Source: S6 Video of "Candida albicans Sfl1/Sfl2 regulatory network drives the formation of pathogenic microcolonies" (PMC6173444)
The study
The authors grow the fungus Candida albicans on a plastic surface under continuous liquid flow, a model for surfaces washed by saliva, and test which genes and transcription regulators affect the structures it forms there. They compare wild-type cells with deletion mutants.

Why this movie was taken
It shows one mutant, Δsfl2 (homozygous deletion), lacking Sfl2, a transcription regulator previously linked to control of hyphal growth. Wild type and other mutants are in separate videos. Single panel, time-lapse darkfield microscopy: no fluorescent marker; material that scatters light looks bright on a dark background. YPD medium at 37°C, shear 0.8 dynes/cm². Flow is from right to left. For the first 2 h (attachment phase) medium seeded with cells (1 × 10⁶ per ml) circulates, imaged every 2 min; from 2 h (growth phase) the medium is cell-free, imaged every 15 min. So the time step changes at 2 h. Printed clock 0.00 to 26.50 h. Scale bar 100 µm.

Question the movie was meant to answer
Do cells lacking Sfl2 attach and grow on the surface under flow, in what forms, and over what time?

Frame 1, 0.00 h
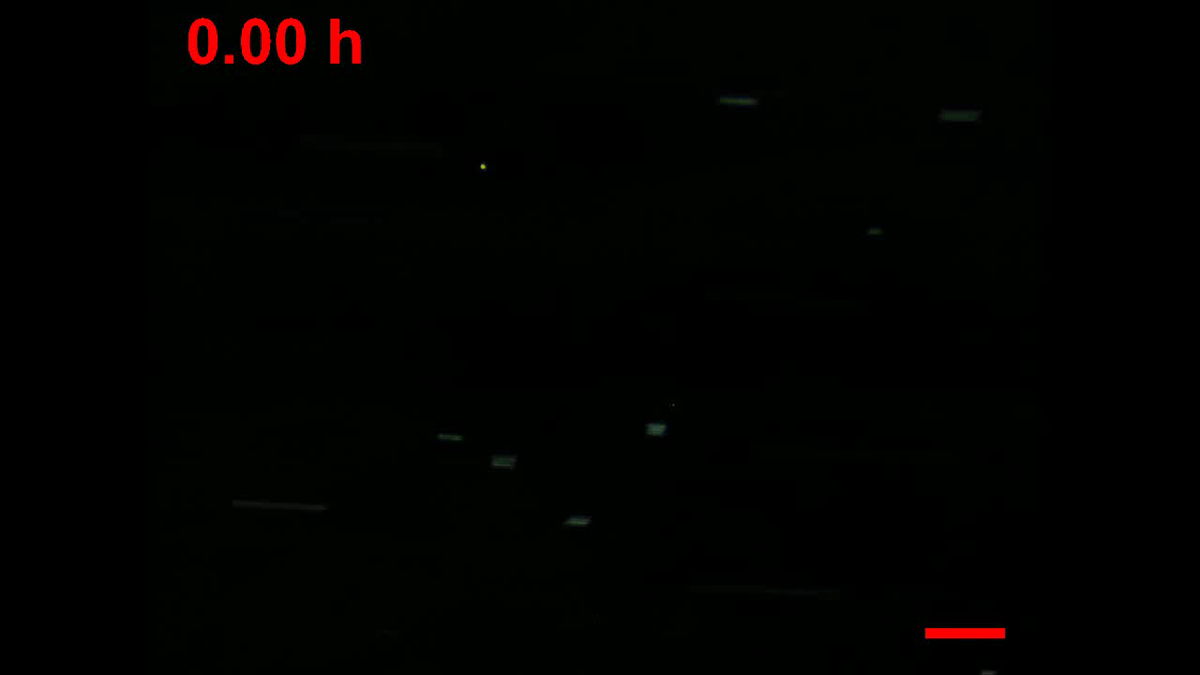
Candida albicans yeast cells are being carried over a plastic surface at 37°C, and colonisation has barely begun. A cell that drifts close to the wall can be caught by cell-wall adhesins, and it must then hold on against the shear. In wild-type cells, warmth and rich medium normally trigger the switch from budding yeast to hyphae. These are long filaments that carry additional adhesins, such as Als3 and Hwp1, and they help bind cells to the surface and to each other. Sfl2 is a transcription regulator previously linked to hyphal growth, so the Δsfl2 mutant tests whether attachment, filamentation and build-up of biomass under flow depend on it.

At time zero almost every cell is still in transit, each smeared along the flow axis during the exposure. The short streaks are probably cells moving slowly near the wall, and the long faint ones cells in faster, out-of-focus layers above, as expected where flow speed falls toward a surface. Only one sharp, yeast-sized point looks stationary, probably a cell already attached, although one frame cannot exclude a fixed particle; a second, much fainter speck is too small to identify. No filaments or clusters are visible, so the surface is essentially bare.

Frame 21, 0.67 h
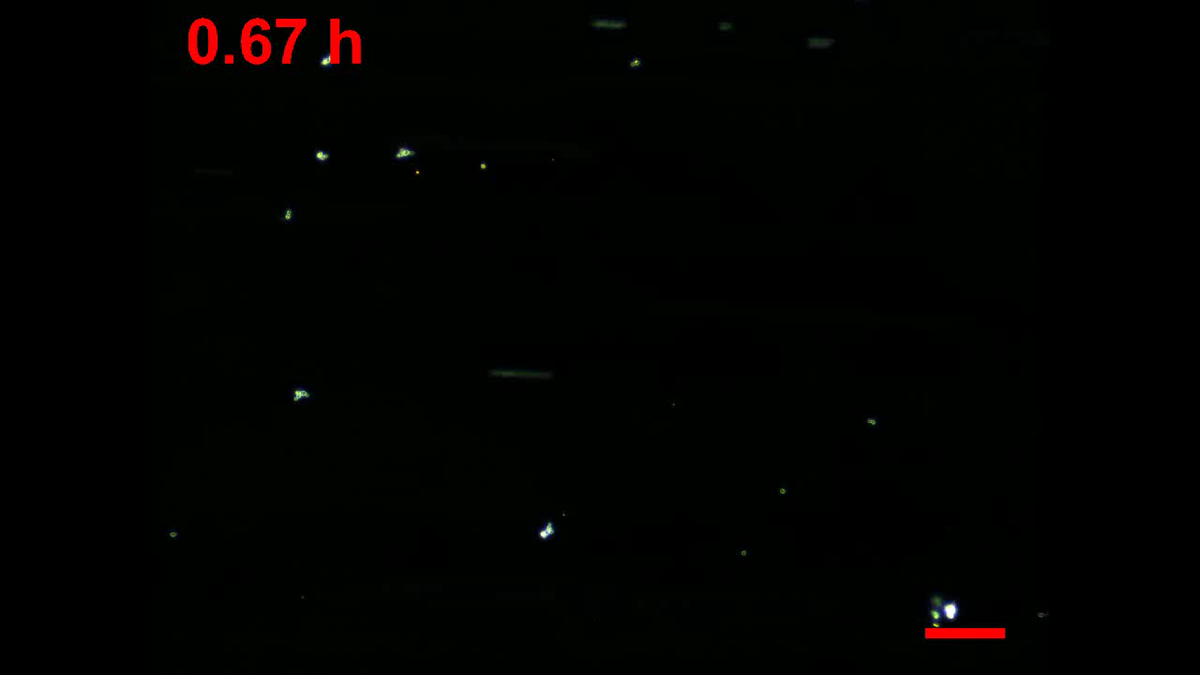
Δsfl2 cells are now capturing the surface, so loss of Sfl2 does not block initial attachment under this shear, but capture is sparse. About 14 single cells, doublets and small clumps have settled one after another, against more than 200 groups in the paper's wild-type run at the same time. Poor adhesion would explain that gap, although passing cells look about as frequent in both runs only by a rough count, so a seeding difference remains possible. Most cells hold their position once caught. At least one early arrival was gone by 0.23 h, probably a weakly bound cell swept off or one still creeping along the wall.

Attachment, not division, explains most of the gain: several clumps appear whole between observations, too fast for budding, so those cells were probably already joined when they landed. The clump at the scale bar became brighter and gained neighbours after 0.43 h, probably by catching passing cells, though shifting within the clump could contribute.

Some single cells show the rounded rim of yeast, and the doublets may be mother-bud pairs. No clear germ tubes are visible, but it is early to call a filamentation defect. The original bright point stayed fixed without budding, so it could still be a particle.

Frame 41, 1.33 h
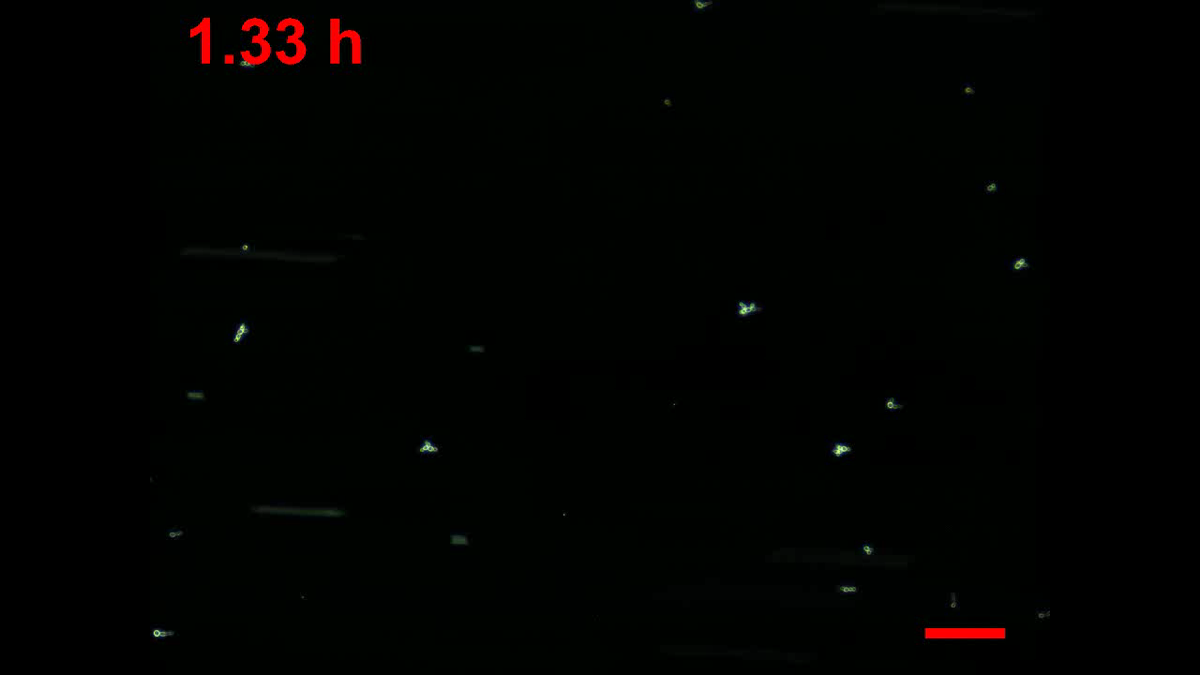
Δsfl2 cells keep arriving but hold on poorly, so the surface population is being replaced more than built up. Within two minutes at 0.80 h nearly every settled cell and clump vanished, including the large bright clump and the original bright point, while about as many others sat ready-formed at new sites. These newcomers held until 0.87 h, and then most of them were gone by 0.90 h, leaving about eight groups. A few cells and fixed specks stayed in place through both exchanges, ruling out a field shift. Losing and gaining so many at once suggests a shared push acting on weak bonds. A further run of losses came between 1.10 and 1.20 h, and a large, out-of-focus ring crosses the upper edge at 1.20 h. It is probably a bubble, which makes bubbles or flow surges a likely cause. New arrivals have since raised the count to about 18. The earlier impression that most cells hold once caught was therefore premature.

Some cells now carry thin extensions, probably germ tubes, so Sfl2 does not seem essential for starting filamentation. The persistent cell near the downstream edge has gained a short projection, while the cell left where the bright clump sat has a tube about one cell length or more. Others landed already extended. Several tubes point upstream, perhaps because the tip grips while the cell body trails.

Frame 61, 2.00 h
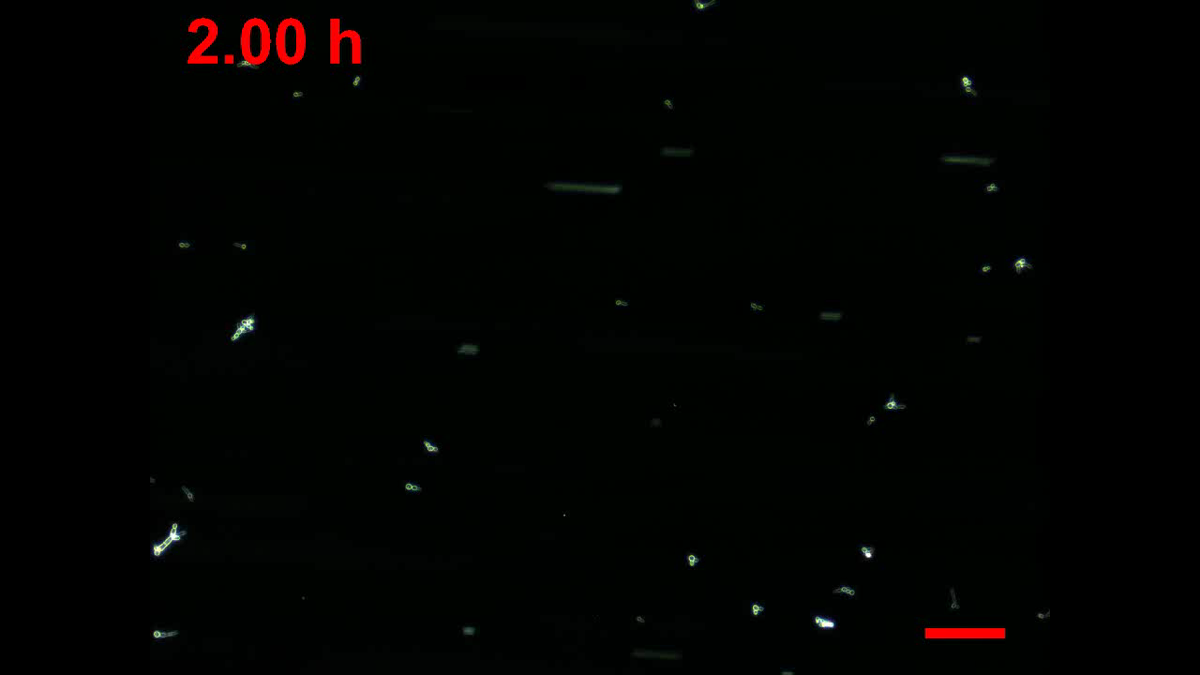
Δsfl2 cells are now growing in place while the surface population keeps turning over, so this attachment phase ends with roughly 28 attached cells or groups, up from about 18. Elongation is clearest in cells that held position: the germ-tube cell near the scale bar has lengthened to about 25 µm including its body, the upstream tube-bearing cell has added a second projection, and a round cell near the downstream edge now has a thin extension. These directions vary, which weakens my tip-gripping idea. Polarised growth therefore still proceeds without Sfl2, though its rate cannot be judged without wild type.

Losses come in a burst again. Cells accumulated steadily until 1.90 h, then two long-held clumps and several recent arrivals disappeared by 2.00 h while many single cells stayed. Clumps probably feel more drag per surface contact. The large filament-bearing group at the downstream edge appeared in the same interval, too fast for growth, so it was caught ready-formed, perhaps beside or on a resident germ-tube cell.

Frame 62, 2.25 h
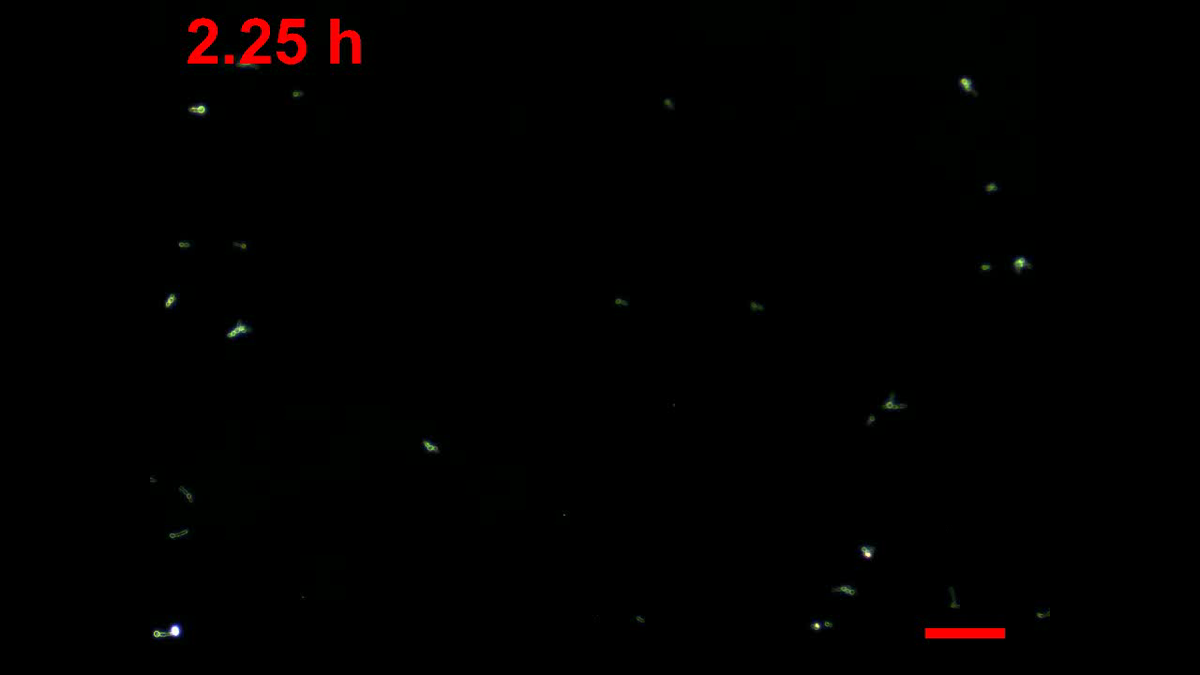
The Δsfl2 population has lost its supply of new cells, so the surface now depends on what its attached cells can hold and grow. The streaks of passing cells are gone, as expected once cell-free medium replaces the suspension. Attached groups dip slightly, from about 30 to 27. Most single cells and small groups kept their places, but roughly half a dozen were lost, including the filament-bearing group at the downstream edge.

That group's departure reveals a single germ-tube cell, supporting my guess that it had landed on or beside a resident, which apparently held better than the aggregate did. The branched clump nearby is smaller and reoriented, probably after shedding cells. Two new groups and a bright body touching a tube-bearing cell are probably late stragglers or cells re-caught after detaching upstream.

Germ tubes persist, but any lengthening is too small to judge with the focus slightly softer.

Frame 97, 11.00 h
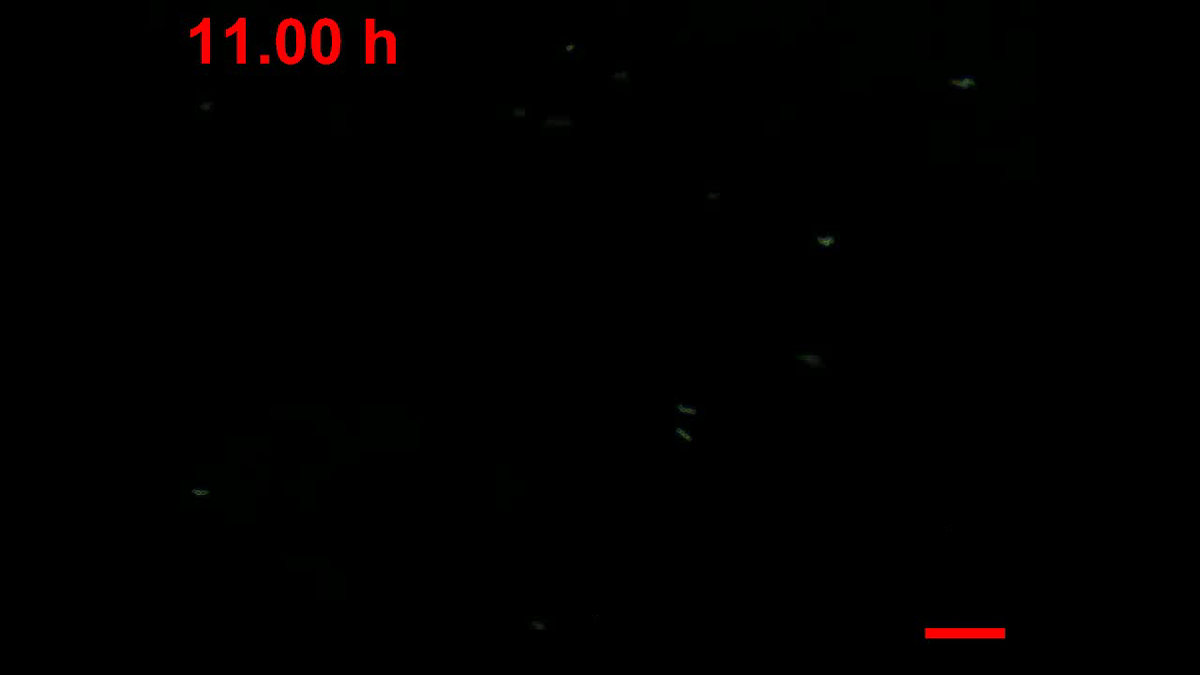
Δsfl2 cells can grow on the surface but not keep it: growth continues in those that hold, while bursts of detachment strip them away until the field is empty. Between 2.25 and 3.75 h, several anchored cells lengthened clearly, one downstream-edge germ-tube cell from roughly 20 to nearly 40 µm. Others became short branched groups, probably by budding or adding tubes. Polarised growth thus persists without Sfl2, but growing cells also present more drag.

Attached groups peaked at about 32 at 3.25 h. More than half were lost by 3.50 h, and more than half of the remainder by 4.00 h; only about four were left at 5.25 h, when even the longest filament-bearing cells were gone. A fixed speck stays in place, so the loss is real. From 6.50 h a single group remained, a resident near the downstream edge that had held since the attachment phase, repeatedly budding and shedding cells. It left by 8.50 h, and at 8.50 to 8.75 h only one tiny, speck-like body remained. Extension and hours of residence evidently do not secure anchorage; weak adhesion is likely, though flow disturbances could set the timing of the bursts.

From 9.00 h a few short groups land, but each set is largely swapped for another within about an hour. They are probably cells shed upstream and re-caught, as reported for this type of filtered flow chamber [PMC5715965]. At 11.00 h about six clear groups sit at new sites, with several faint, smeared bodies that are probably still drifting. No long filaments or mat are visible.

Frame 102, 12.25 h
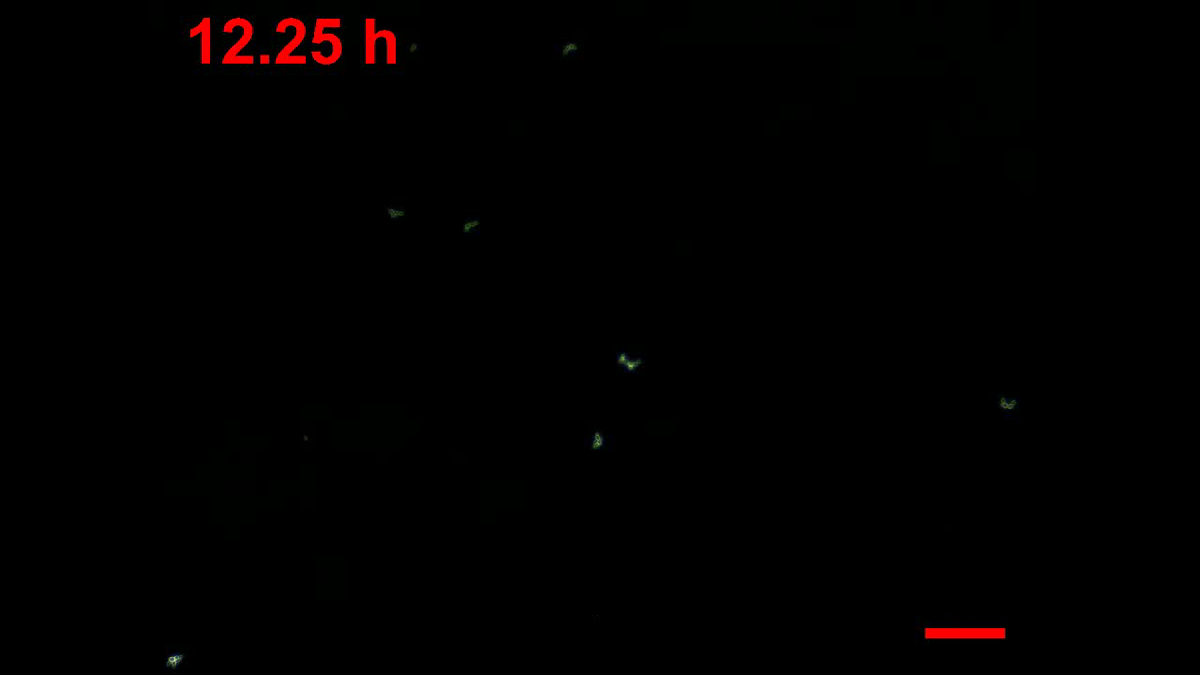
Δsfl2 cells are still growing on the surface but being lost about as fast as they arrive, so biomass does not build up. The faint, smeared bodies seen at 11.00 h were gone by 11.25 h, as expected of cells drifting near the wall. The side-by-side pair of chains and two other clear groups detached between 11.25 and 11.50 h, when new groups appeared ready-formed. A streak at 11.75 h is probably a passing cell, supporting recruitment of cells shed upstream.

Anchored cells still multiply: one upstream group lengthened from about 22 to 34 µm by 12.00 h, probably by budding, though capture could add cells. It was gone by 12.25 h, when about half of the groups left together. A small cell persisting throughout became a short curved group. The rounded outlines suggest yeast or short chains of budded cells rather than long hyphae. Only about seven clear groups remain, consistent with weak anchorage rather than arrested growth.

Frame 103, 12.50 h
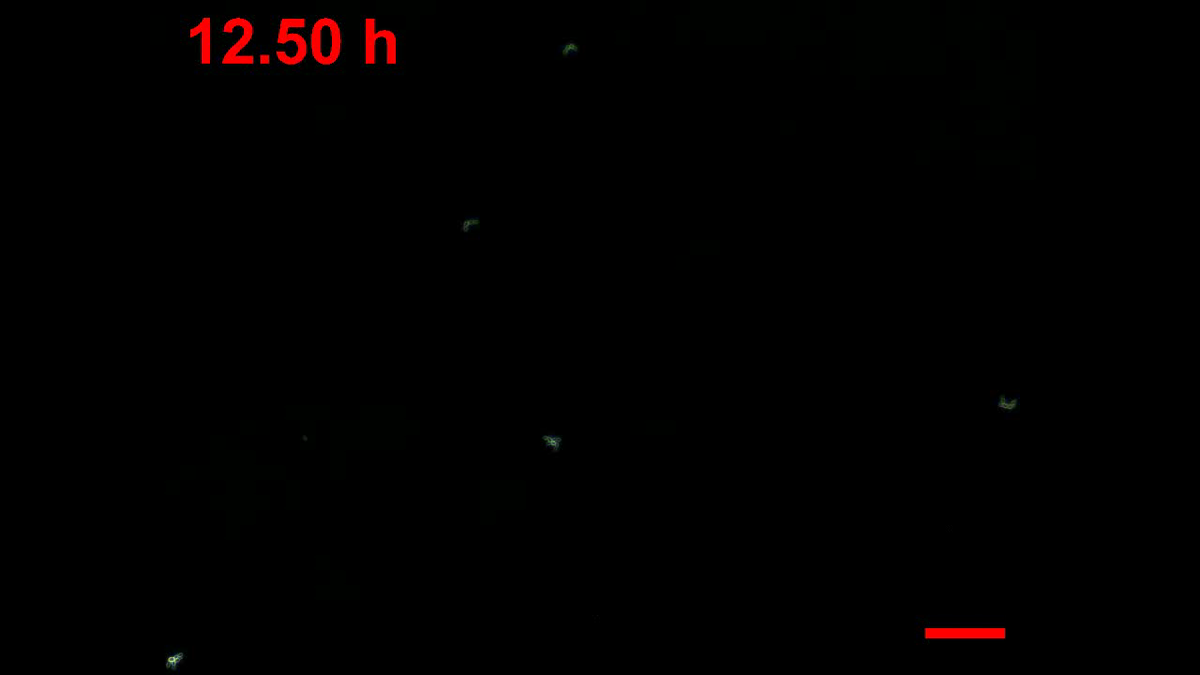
Δsfl2 groups are again being lost faster than they are replaced: clear groups fall from about seven to five in 15 minutes. Four keep their sites, as does the fixed speck, so the losses reflect individual bonds failing rather than a field shift. The bright, bent group near the centre and the smaller upper-left group are gone, although a close neighbour of the latter held. Neighbours under nearly the same flow can therefore differ in anchorage.

The compact group below the centre has left its site, and a branched cluster now sits about 55 µm directly downstream. It may be the same group, slid or rolled along the wall and then re-gripping, but its shape differs enough that a new capture is possible. Some ready-formed arrivals I attributed to upstream shedding could likewise be short local moves.

The retained groups show no clear growth, unsurprising over 15 minutes. They remain short sets of oval cells without long hyphae.

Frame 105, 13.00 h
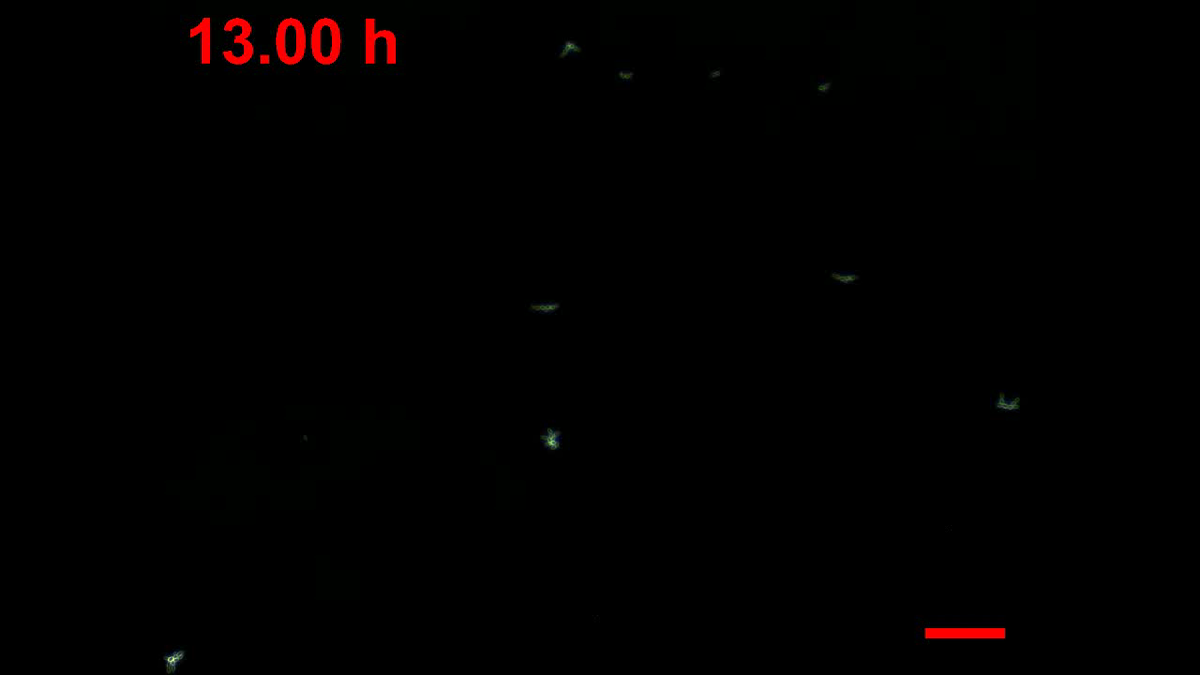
Δsfl2 cells are regaining surface ground through a burst of capture, with slower growth in the groups that hold. The count stays at five until 12.75 h, then reaches nine by 13.00 h. Five groups, three of them small, appear within 15 minutes at sites that were empty, too fast for budding, so they probably came from upstream. Some may still be drifting near the wall. Two are roughly 35 µm chains lying along the flow, with rounded cell outlines that suggest budded cells still joined rather than long hyphae.

Four groups keep their sites. The upstream-edge and top groups have extended modestly, consistent with continued budding, while the branched cluster that may have slid and re-gripped has held for 30 minutes; its new compact, rosette-like form could reflect added cells or rotation. The bent chain downstream lengthened slightly before detaching. The new chain nearest its old site lies upstream and off to the side, so sliding cannot explain it. Turnover therefore continues despite this net gain.

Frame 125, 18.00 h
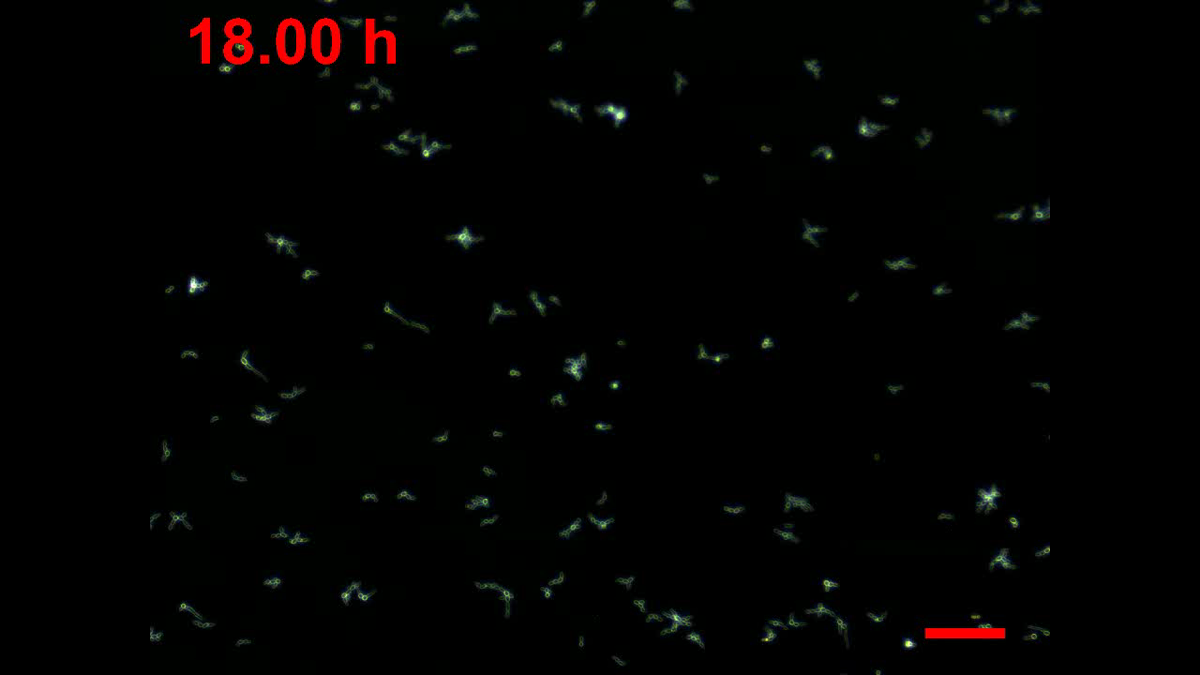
Δsfl2 cells are now gaining more than they lose, so cover is building for the first time since the field emptied. Attached groups rise from nine to about 20 by 14.00 to 15.50 h, reach about 35 by 16.25 h and roughly 100 by 18.00 h. Most of these groups appear at empty sites, so capture drives their number; in one step, to 17.00 h, about thirty land. Passing cells reappear as streaks at 15.50 and 17.25 h, suggesting that growth upstream is feeding a rising supply.

Growth adds to captured cells. A cell anchored since 15.50 h became a branched group, and several groups present at 16.25 h are larger clusters at the same sites. Two germ-tube cells lengthened from about 20 µm to between 33 and 38 µm in 45 minutes, so polarised growth persists, although budded chains and compact clusters dominate.

Losses still come in bursts rather than steadily. More than half of the groups were lost or displaced between 15.25 and 15.50 h, including the large cluster at the upstream edge, and about a quarter between 16.75 and 17.00 h, while most held in the quieter steps. The downstream corner group had detached by 14.00 h, and the rosette was reduced to a small remnant by 14.50 h, which regrew before leaving its site by 18.00 h. The groups remain separate, with no continuous mat.

